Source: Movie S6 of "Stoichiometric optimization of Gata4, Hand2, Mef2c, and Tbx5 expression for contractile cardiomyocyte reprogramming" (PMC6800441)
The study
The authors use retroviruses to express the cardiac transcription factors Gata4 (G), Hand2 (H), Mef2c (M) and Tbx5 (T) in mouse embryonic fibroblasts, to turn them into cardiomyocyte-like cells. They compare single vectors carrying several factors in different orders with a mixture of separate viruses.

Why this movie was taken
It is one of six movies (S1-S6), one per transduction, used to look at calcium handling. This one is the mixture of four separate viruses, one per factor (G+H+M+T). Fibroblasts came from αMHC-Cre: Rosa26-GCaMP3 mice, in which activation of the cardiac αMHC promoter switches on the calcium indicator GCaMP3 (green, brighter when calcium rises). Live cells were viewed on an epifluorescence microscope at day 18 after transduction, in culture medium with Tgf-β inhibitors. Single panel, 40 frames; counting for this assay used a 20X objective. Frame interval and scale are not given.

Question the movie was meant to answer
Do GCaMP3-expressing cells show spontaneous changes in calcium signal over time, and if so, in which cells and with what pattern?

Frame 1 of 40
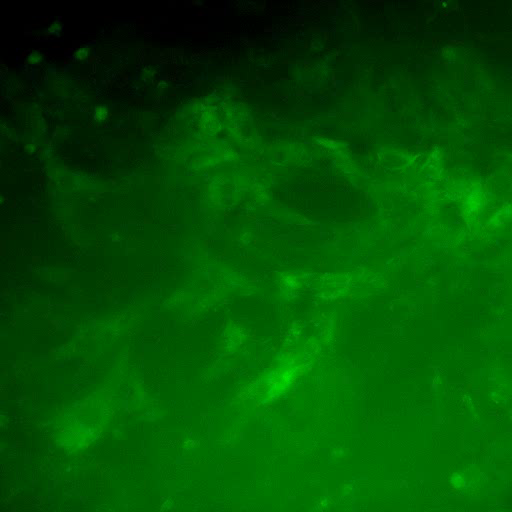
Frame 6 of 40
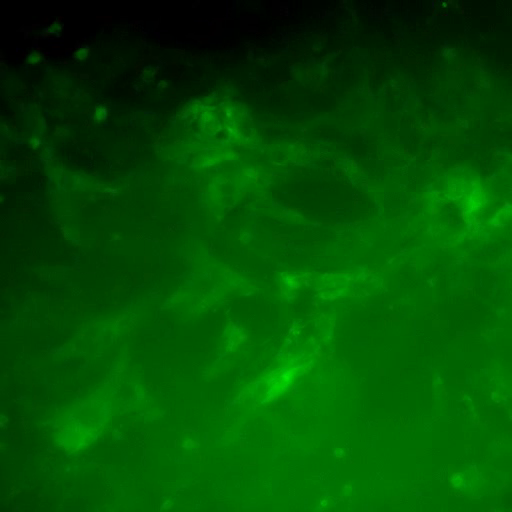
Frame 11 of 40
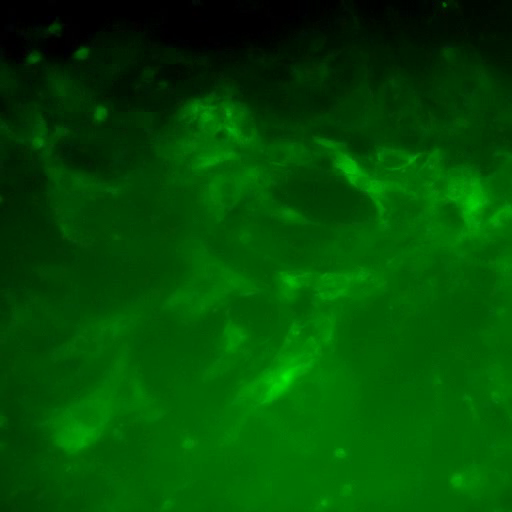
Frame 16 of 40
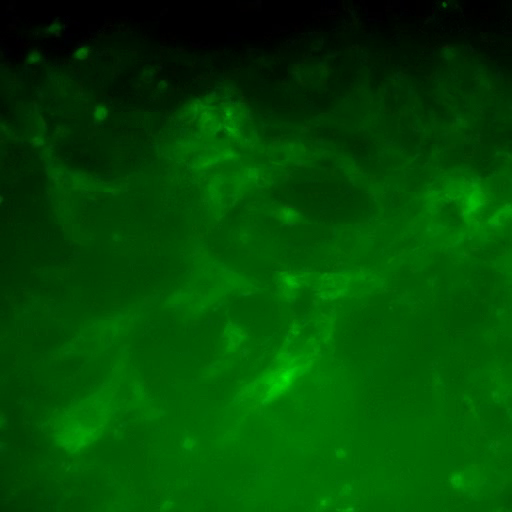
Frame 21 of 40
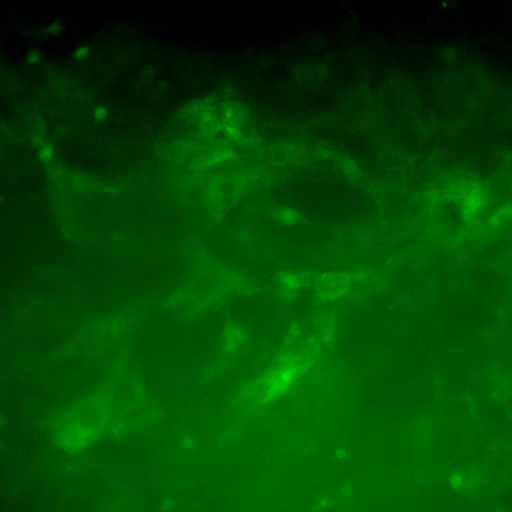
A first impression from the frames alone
A small group fires six rounds in a fixed order, with the fibrous cell ahead each time. Seen: the fibrous cell and sliver are bright before, or further along than, the elongated cell in every round (clearest at frames 1 to 2, 9 to 11, 28 to 29 and 34 to 35). The elongated cell and process then hold a plateau of about two to three frames and drop sharply. Established knowledge: a fixed order with a small delay is typical of coupled excitable cells with a dominant initiator. Inference: one locally coupled unit may have formed in a layer where most cells do not cycle, even though the four factors came on separate viruses. A shared upstream trigger with different delays is also possible.

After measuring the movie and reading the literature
Neighbouring reprogrammed cell regions flash in fixed order
In a dish of fibroblasts being turned into heart-like cells, one small patch of adjoining regions flashed with calcium six times, and the same part began to brighten first each time, which suggests the regions are linked, although the movie cannot show how, or whether the first part drives the second.

What cannot be tested comes first. There is no junction blocker, ablation, membrane or connexin stain, and no frame interval. Coupling, who drives whom and how many cells are involved stay inferred.

What is seen. Most of the field barely cycles, but one patch beside the dark gap acts together: a fan-shaped fibrous region, a thin sliver and an elongated cell with a curved process. It flashes six times, from frames 1, 9, 18, 23, 28 and 34. In 6 of 6 rounds the fan and sliver are further along than the elongated cell in the onset frame: 0.82-1.52 of plateau for the fan against 0.06-0.73. Moving the measuring boxes 500 times never changed this. Round 3 is the closest call. Intervals shorten from 8-9 to 5-6 frames in both parts, so they are not independent. Frames 1 and 28, apparently intra-coded, show the same order; nothing is saturated and the regions share image rows.

What goes against a simple story. The switch-off is nearly simultaneous: the middle of the elongated cell trails by only 0.07-0.40 frame, and its lower part falls before the fan in four of six rounds. The sliver is early although it lies at the far end of the elongated cell, and it has no fixed order against the middle of the fan. So the onset order is fixed, but a wave setting out from the fibrous cell is not shown. A hidden extension of that cell, one large branched cell, or an unseen common trigger would also fit. No visible neighbour reliably fires first.

How slow is it? GCaMP3 decays in about 222 ms in beating myocytes, and the fan can lose nearly all its signal in one frame. If the same kinetics hold here, the lag is hundreds of milliseconds in the clearer rounds, while fibroblast-bridged myocytes lag by at most about 11 ms. That would favour slow messenger spread or release latency. It is only an estimate.

Other movies. One of five, S5, has a similar pair, four of four events, but blurred, moving and found by a search for order. S4 is synchronous without a stable order.

Context. The paper counts flashing cells (Fig. 3C) and reports no timing or connexin. Synchronous groups of induced cardiomyocytes and connexin-43 between them are published, although another factor mix showed no sign of coupling. Linked firing is therefore expected; the measured onset order is the small new part. Faster imaging with known timing and a junction blocker would decide.

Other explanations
1. One large branched or multinucleate cell with ordered internal release. For: continuous active outline about 130 px, strict 1:1, near-common switch-off. Against: sharp boundary in onset timing; different waveforms (fan overshoots, elongated part does not). About 0.25; it would also be a linked unit.
2. Unseen common trigger with different latencies. For: early sites on both sides of the late one; near-common switch-off. Against: no phase-locked earlier activity seen, though a cell without reporter would be invisible. About 0.3.
3. Same onset but different calcium or indicator kinetics. For: the fall lags much less than the rise. Against: follower near baseline while leader is full, then full one frame later, in four of six rounds. About 0.1.
4. Imaging artefact: under 0.03.
5. Chance alignment of independent oscillators: under 0.02; 6/6 with shared irregular intervals.

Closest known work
Nearest: PMC3935923 (opened by passages), MEF-derived iCMs with a GCaMP reporter and TGF-beta inhibitor; Movie S2 is titled groups of iCMs beating synchronously at day 18. Same: grouped activity. Left as new: a measured onset order, 6/6, in one patch.
PMC4579788 (passages): connexin-43 joins cTnT+ iCMs in a GHMT-based culture; structural basis for coupling, no order in the passages read.
PMC7810870 (passages): spontaneously beating fat-derived cells with synchronised contraction and Cx43 between them; different source, no order in the passages read.
PMC3660533 (passages): GCaMP3 flashing in reprogrammed MEFs; a gap-junction blocker did not alter resting potential and no Cx43 was seen at borders with neonatal myocytes. Evidence against assuming coupling.
PMC3123623 (passages): fibroblast-bridged myocytes, 0.7-11 ms delay.
PMC6482135 (passages): same lab and reporter; counts.

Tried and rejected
Codec delay, rolling shutter, saturation, bleaching; box placement; slow rise alone; blur mixture for the fan gradient; right clump or blob as trigger; S1/S2 ordered candidates. A fixed delay for both rise and fall was tested and not supported. Speed in um/s not computed: no scale or frame interval. Literature searches: checks, plus 27 for kinetics.

